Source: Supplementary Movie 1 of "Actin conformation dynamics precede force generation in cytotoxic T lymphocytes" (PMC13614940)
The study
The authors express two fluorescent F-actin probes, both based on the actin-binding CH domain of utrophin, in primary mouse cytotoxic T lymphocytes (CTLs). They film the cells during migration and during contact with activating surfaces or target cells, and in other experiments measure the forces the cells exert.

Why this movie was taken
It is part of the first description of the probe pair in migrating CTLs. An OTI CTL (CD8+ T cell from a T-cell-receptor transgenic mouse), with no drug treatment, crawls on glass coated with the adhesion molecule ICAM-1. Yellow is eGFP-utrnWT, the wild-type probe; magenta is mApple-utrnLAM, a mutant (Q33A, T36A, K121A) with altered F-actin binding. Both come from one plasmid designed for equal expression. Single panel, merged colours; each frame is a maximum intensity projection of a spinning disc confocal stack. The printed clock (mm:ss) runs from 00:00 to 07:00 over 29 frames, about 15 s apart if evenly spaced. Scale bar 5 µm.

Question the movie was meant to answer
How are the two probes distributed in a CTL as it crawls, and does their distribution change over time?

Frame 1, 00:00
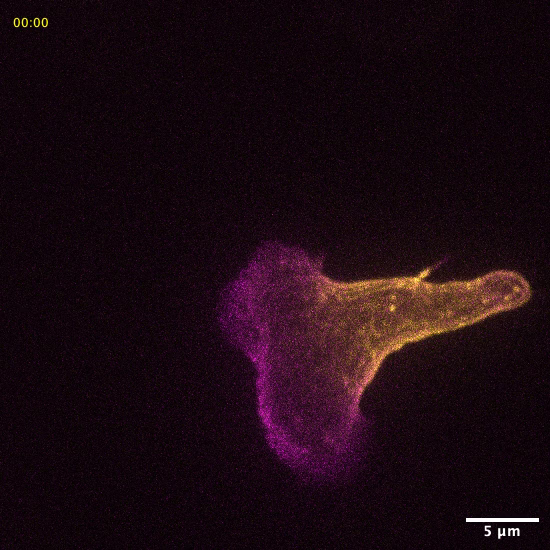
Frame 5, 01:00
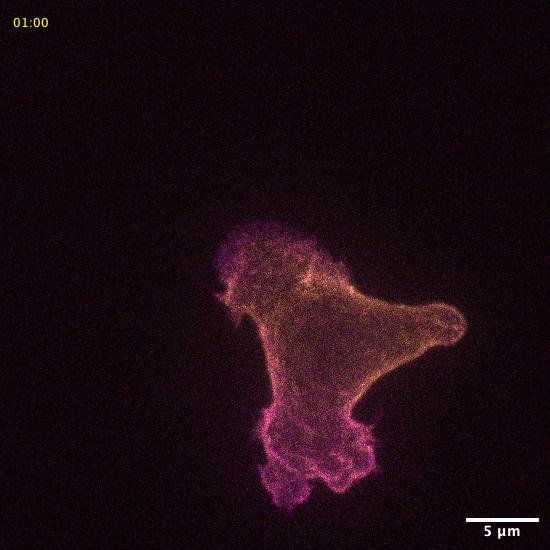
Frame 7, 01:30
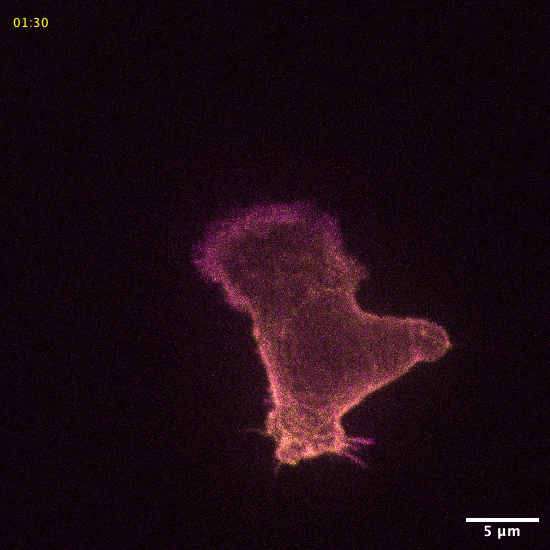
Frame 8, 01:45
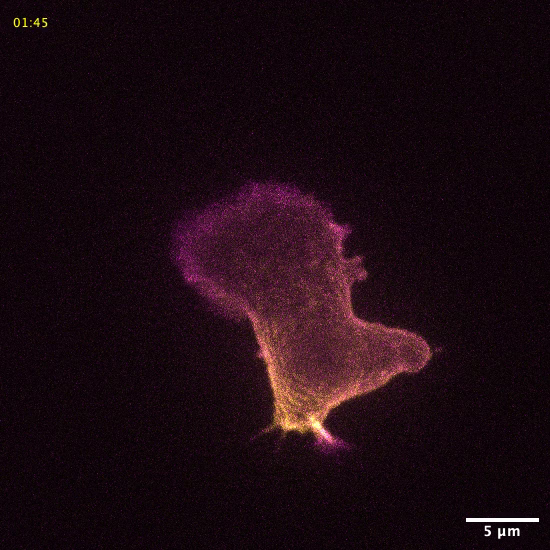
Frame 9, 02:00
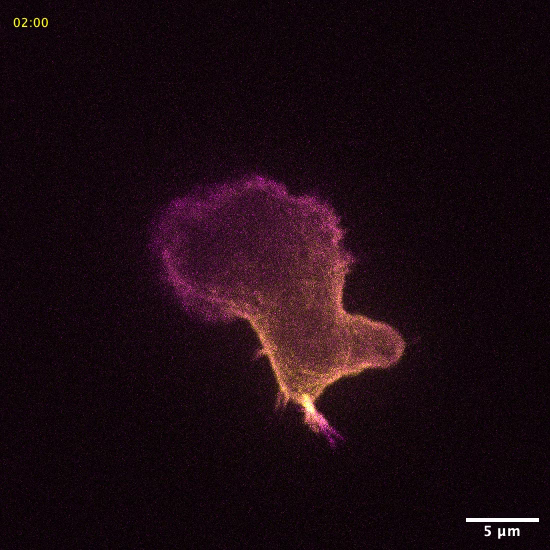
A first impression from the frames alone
UtrnWT rises in the losing front before that front retracts. Seen: the lower lobe is strongly utrnLAM-dominated at 00:00 and its utrnWT share rises steadily from the first 15-45 s, while it still spreads. It shrinks clearly only at 01:15-01:30 and is utrnWT-rich by 01:45. Inference: the actin of a doomed front changes state up to about a minute before its edge gives way, so the ratio might forecast which front will lose. Causes could include filament ageing, less Arp2/3 branching, cofilin turnover or early myosin recruitment. One lobe in one cell cannot show prediction, and the upper lobe also gains utrnWT temporarily around 00:45-01:00 yet recovers and wins.

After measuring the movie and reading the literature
Actin probe ratio tracks a front's slowing
In one crawling killer T cell, a front that will be abandoned gains the 'rear-type' actin probe over the 30-45 seconds before it pulls back, but it is already slowing over the same frames and the front that goes on to win gains as much while stalled, so in this cell the probe reflects how the edge is moving and does not tell which front will lose.

When a crawling T cell splits its front, one lobe must be given up. The first reader saw the doomed lower lobe turn from utrnLAM-rich to utrnWT-rich before retracting and wondered whether the ratio forecasts the loser. The colour change is real. The forecast is not supported in this cell, and the cause is untested.

In the lobe's outer 2 µm the utrnWT fraction climbs 0.13, 0.16, 0.21, 0.25, 0.29, 0.40, 0.50 between 00:00 and 01:30. Whole-cell signal is steady. Total utrnWT in the lobe grows even as its area shrinks.

The rim advances 0.98, 0.55 and 0.32 µm per 15 s and first retreats at 00:45-01:00. The ratio thus rises 30-45 s before retreat but over the same frames as the slowing; which comes first cannot be resolved. The upper lobe is a natural control: stalled, it goes from 0.20 to 0.33, above the loser at that moment, then falls to 0.16 as it advances. Neither level nor trend at 00:45 identified the loser. In a second competition, in a formin-inhibited cell, level failed again but trend was right.

Around whole outlines, the ratio matches the last step better than the next in 4 of 4 moving cells. It adds no detectable prediction in 3 of 4; the DMSO cell is the exception. The Arp2/3-inhibited cell barely moved and tests nothing.

Three more retreating lobes, two in the formin-inhibited cell and one in a myosin-inhibited cell, gain utrnWT through stall and retreat, making 4 of 4 lobes in three cells. Two of these were already still when filming began, so their gain before clear retreat could equally be read as advance warning. The myosin-inhibited lobe (0.12 to 0.42) argues against a need for full myosin II activity, but it is one lobe and inhibition may be partial.

A simple reading is that protrusion supplies fresh, utrnLAM-favouring actin and that stalling lets utrnWT-favouring actin take over. I did not test network age, and no cofilin, branching or myosin marker exists here.

The source text reports front-rear bias and a LAM-to-WT change at the synapse but, in what I read, no link to edge speed. Supplementary Fig. 3a shows single time points; the image of Fig. 1a was not available. The nearest known result is competing neutrophil fronts that slow, stall and retract with little early warning. What is new is modest: the same course read with a conformation-probe ratio in a few T-cell lobes. Many untreated lobes, finer timing and raw z-stacks would decide whether the DMSO residue is genuine prediction.

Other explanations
A. Forecasting: actin state changes first and predicts loss. For: 0.14 to 0.24 while the main lobe still creeps out; SMIFH2 lower 0.13, 0.19, 0.28 with steps ~0, -0.04, -0.26 before -0.74; pNB corner 0.12, 0.14, 0.16 before its -0.67 step; in SMIFH2 frames 8-9 the later loser rises 0.16 to 0.21 while the winner moves 0.23 to 0.25, so direction of change fits there; DMSO residue. Against: in the main movie level and direction of change both fail (winner +0.13, loser +0.10 over frames 1-4); level also fails in SMIFH2 at 80 s (loser 0.21, winner 0.25); no added prediction in 3 of 4 moving cells. Two competitions only: level picks the loser in 0 of 2, direction in 1 of 2. About 20%.

B. Myosin recruitment or tension drives the gain. For: retracting ends become strongly WT-rich; the paper links utrnWT to tension. Against: the pNB corner still goes 0.12 to 0.42 (1 lobe, 1 drugged cell; inhibition may be incomplete); p-MLC2 colocalises more with utrnLAM in the paper. Not directly tested. About 10%.

C. Thickness, focus, or cortex/body crowding into the lobe. For: maximum projection; after 00:45 area falls while W accumulates. Against: rise starts while area grows, is present in the distal 2 µm, and mean L does not rise with W. No z-stack to exclude it. About 8%; likely contributes after 01:00.

D. Bleaching, scaling, bleed-through. Against: stable whole-cell totals and winner and loser going opposite ways after 00:45. About 2%.

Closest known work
Nearest: PMC10150694 (opened, passages): HL60 cells with two competing fronts. The loser slows gradually, stalls, then retracts; cytoskeletal features predict outcome above 70% only in about the last 15 s; myosin arrives at the loser after the decision. Same course and absence of an early predictor; no conformation probes, not T cells.

PMC7688639 (opened, passages): origin of utrnLAM; front bias vs utrnWT in neutrophil-like cells. Same front/rear bias; no front-to-rear time course in the passages read.

PMC8942371 (opened, passages): RhoA-GTP high before retraction onset, Rac1-GTP before protrusion. Same cross-correlation approach; true leading signals, other cells.

PMC13614940, source (opened): same probes; time course only at the synapse.

PMC10724141 (not opened, abstract): Rac coupled to protrusion, Rho activation follows in retraction.

Left as new: the time course of this probe ratio in four retreating T-cell lobes (three cells) set against edge motion.

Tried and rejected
Level of the ratio as predictor: 0 of 2 competitions. Direction of change: 1 of 2; fails in the main movie, fits SMIFH2. Pooled advancing rims that next retreat have more WT (median 0.27 vs 0.22), but in the main movie the last step accounts for it. Bleaching and saturation: rejected.

Results that cut against or do not help my reading: DMSO residue; in a pooled point test the DMSO advancing rims also differ (0.13 next-retreating vs 0.10); rate of change of ratio correlates more with the next step (-0.24) than the last (-0.05), with +0.29 three steps back - this window spans the next step and is what a signal following speed would give, but it does not separate the two; CK666 shows almost no relation (-0.11, -0.02) and its steps do not persist (-0.09), so it is no Arp2/3 test. First script failed on a missing module.

